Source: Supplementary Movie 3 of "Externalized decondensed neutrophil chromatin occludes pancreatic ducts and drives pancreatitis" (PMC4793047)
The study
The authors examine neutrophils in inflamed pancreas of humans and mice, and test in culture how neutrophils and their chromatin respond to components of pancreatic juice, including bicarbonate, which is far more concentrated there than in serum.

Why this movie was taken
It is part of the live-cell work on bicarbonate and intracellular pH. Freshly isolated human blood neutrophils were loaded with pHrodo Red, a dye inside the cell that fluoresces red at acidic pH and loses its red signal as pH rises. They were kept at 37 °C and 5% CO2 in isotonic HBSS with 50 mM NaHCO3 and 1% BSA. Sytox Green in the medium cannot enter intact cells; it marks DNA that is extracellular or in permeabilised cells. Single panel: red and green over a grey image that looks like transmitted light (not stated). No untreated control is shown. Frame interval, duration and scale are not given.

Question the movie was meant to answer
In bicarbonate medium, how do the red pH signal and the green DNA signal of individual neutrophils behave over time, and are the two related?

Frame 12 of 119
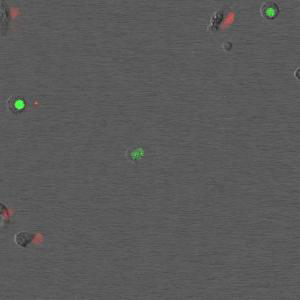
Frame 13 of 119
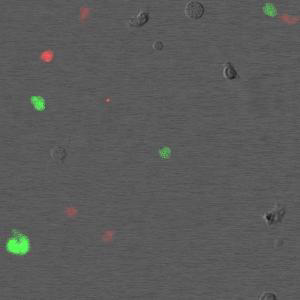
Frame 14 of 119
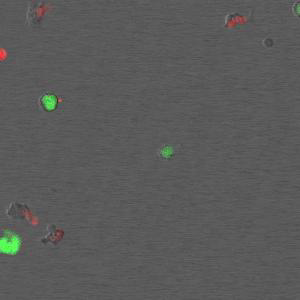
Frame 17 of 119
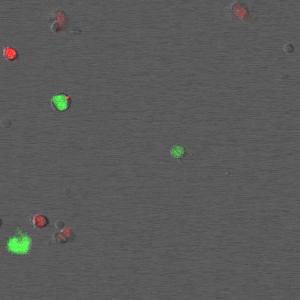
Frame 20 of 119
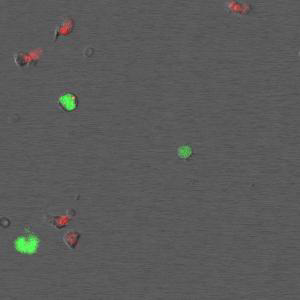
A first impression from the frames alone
Chromatin is held for more than 30 frames in a leaky cell, then leaves as one coherent mass within about two frames. Seen: Sytox already stains this cell when it arrives. Its DNA nearly fills the outline by frame 14, stays inside through about frame 45, and lies beside a persistent cell remnant by frame 47. Known from other work: trap release is usually described as swelling chromatin bursting the plasma membrane. Inference: a membrane leaky enough for Sytox was not the last barrier here. The cortex, lamina remnants or a small rupture that suddenly widened may have held the DNA. It left through one side, more like a nucleus squeezed out than a cell dissolving. This is one cell, and its history before permeability is missing.

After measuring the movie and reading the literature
Leaky neutrophil keeps, then suddenly expels its DNA
One dying neutrophil in bicarbonate let a DNA dye in for at least about a quarter of an hour before its chromatin came out through one side, within about a minute, and left an emptied cell body behind; the source paper shows and names this sudden release but, in the parts read, does not remark on the delay.

The decisive tests of what held the DNA (z-stack, membrane, lamin and actin markers, perturbation) cannot be run here, so only the sequence of events is established, and the abrupt version of it in one cell.

A neutrophil whose surface admits a DNA dye has not necessarily let its DNA go. The cell in question enters the field already Sytox-positive and keeps its chromatin within a round outline for over thirty frames. Measured against an immobile neighbour, the DNA stays within about a pixel from frame 14 to 45, then moves 14 pixels in two frame intervals. Frame 46 catches it straddling the edge. The pale body left behind moves less than two pixels and keeps its red granule: the DNA left the cell, the remnant did not slide off. The mass then grows about fourfold in area.

The first reader's description stands, with corrections: the field shifts, not the cell; a cytoplasmic rim is visible; frames 12-14 are misregistered. The missing history is partly in Supplementary Fig. 9C, where the same cell is faintly green at 4 min and has lost its DNA by 28 min. That scale gives a hold of at least about 17 min and an exit of about one minute (inferred).

In the same movie, 1 of 4 leaky cells releases in view. In pancreatic juice, 4 of 22 leaky cells release, 320-750 frames after dye entry, 15 do not by the end and 3 are unclear. So holding is common there, but the release seen closely is gradual. In 150 mM bicarbonate the lag is mostly a frame or less, with 3 or more frames in 5 of 25. These results narrow the claim: a long hold is frequent in one movie, not general, and a long hold ending in abrupt exit is one cell.

The mechanism is inference. A dye needs a far smaller hole than chromatin, so a damaged plasma membrane suffices; a lamin or actin shell is possible but unmarked. The contrast with bursting is weak: Neubert and colleagues timed about half an hour between maximal expansion and rupture, with lamin opening on one side, and a review gives the cortex-backed membrane as barrier. Projection cannot be fully excluded in one plane.

The paper names the sudden release and displays the hold, without timing it in the parts read; Figures 3 and 4 hold population and fixed-cell data only. I rate this a new case of a known kind. What remains is the dye-entry-to-release interval in this setting, and the reminder that Sytox fluorimetry includes leaky cells, which the paper itself states.

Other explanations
1. Specific retention by lamin, nuclear envelope or cortical actin (first reader's reading). For: lobed contour kept before and after exit; long holds in Movie 1. Against: no marker; a small membrane lesion alone explains it. About 25% as the dominant barrier; untested.
2. Active squeezing. For: one-sided exit, small remnant. Against: cell round and immotile, mass keeps swelling after leaving. About 5%.
3. Projection: DNA already above or below the cell before frame 46. For: a single plane cannot exclude it. Against: DNA stays within the outline during the field shift, and frame 46 catches it straddling. About 5%.
4. Remnant is a second cell or slid away. Against: unchanged position, persistent red granule. Under 3%.
5. Necrotic lysis or handling damage rather than a regulated trap: not excluded; no untreated control and no citrullination marker in this movie. It concerns cause and is compatible with the best explanation.

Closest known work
Nearest opened: PMC6138659 (Neubert 2018; passages). Same: chromatin expands to the membrane (mean 82 min) and waits until it ruptures (mean 116 min) after PMA; lamin B1 opens on at least one side; expansion depends little or not on actin. Left as new: dye permeability timed before release, and in bicarbonate or juice; in the passages read, dye entry before rupture is not scored.
PMC9907214 (review; passages). Same: the plasma membrane with actin cortex is the barrier, opened by cortical disassembly plus chromatin swelling; gasdermin D pores mentioned. Differs: no single-cell interval.
PMC5423591 (opened by keyword, no relevant passage).
PMC7502743 (opened, only references matched).
PMC9754625 (not opened; abstract opening only): NINJ1 and membrane rupture; no neutrophil DNA release in what was seen.
PMC7132277 (Thiam 2020): not in the open collection. From memory it describes membrane permeabilisation before DNA release; if right, the order is already known. Unverified.

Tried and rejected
Drift artefact: rejected against the reference cell. Remnant sliding: rejected. Duplicated frames: none. Decondensation at frames 12-14: rejected, channels offset. Green intensity as DNA amount: rejected, saturation and unknown dye kinetics. 'heldD' point in Movie 1 read zero and missed its cell.
Went against the reading: Movie 2 lags mostly 0-1 frame, so a long hold is not general; my earlier idea that hold length depends on the medium is dropped as a claim, since dye, dose and experiment differ. Only 4 of 22 Movie 1 cells release, and cell 6 does so gradually. Ring flags lag visible opening (cell 6: 665 by eye, 701 by ring) and are false or unclear for cells 19 and 20; the entry time of 20 is contaminated by passing DNA.

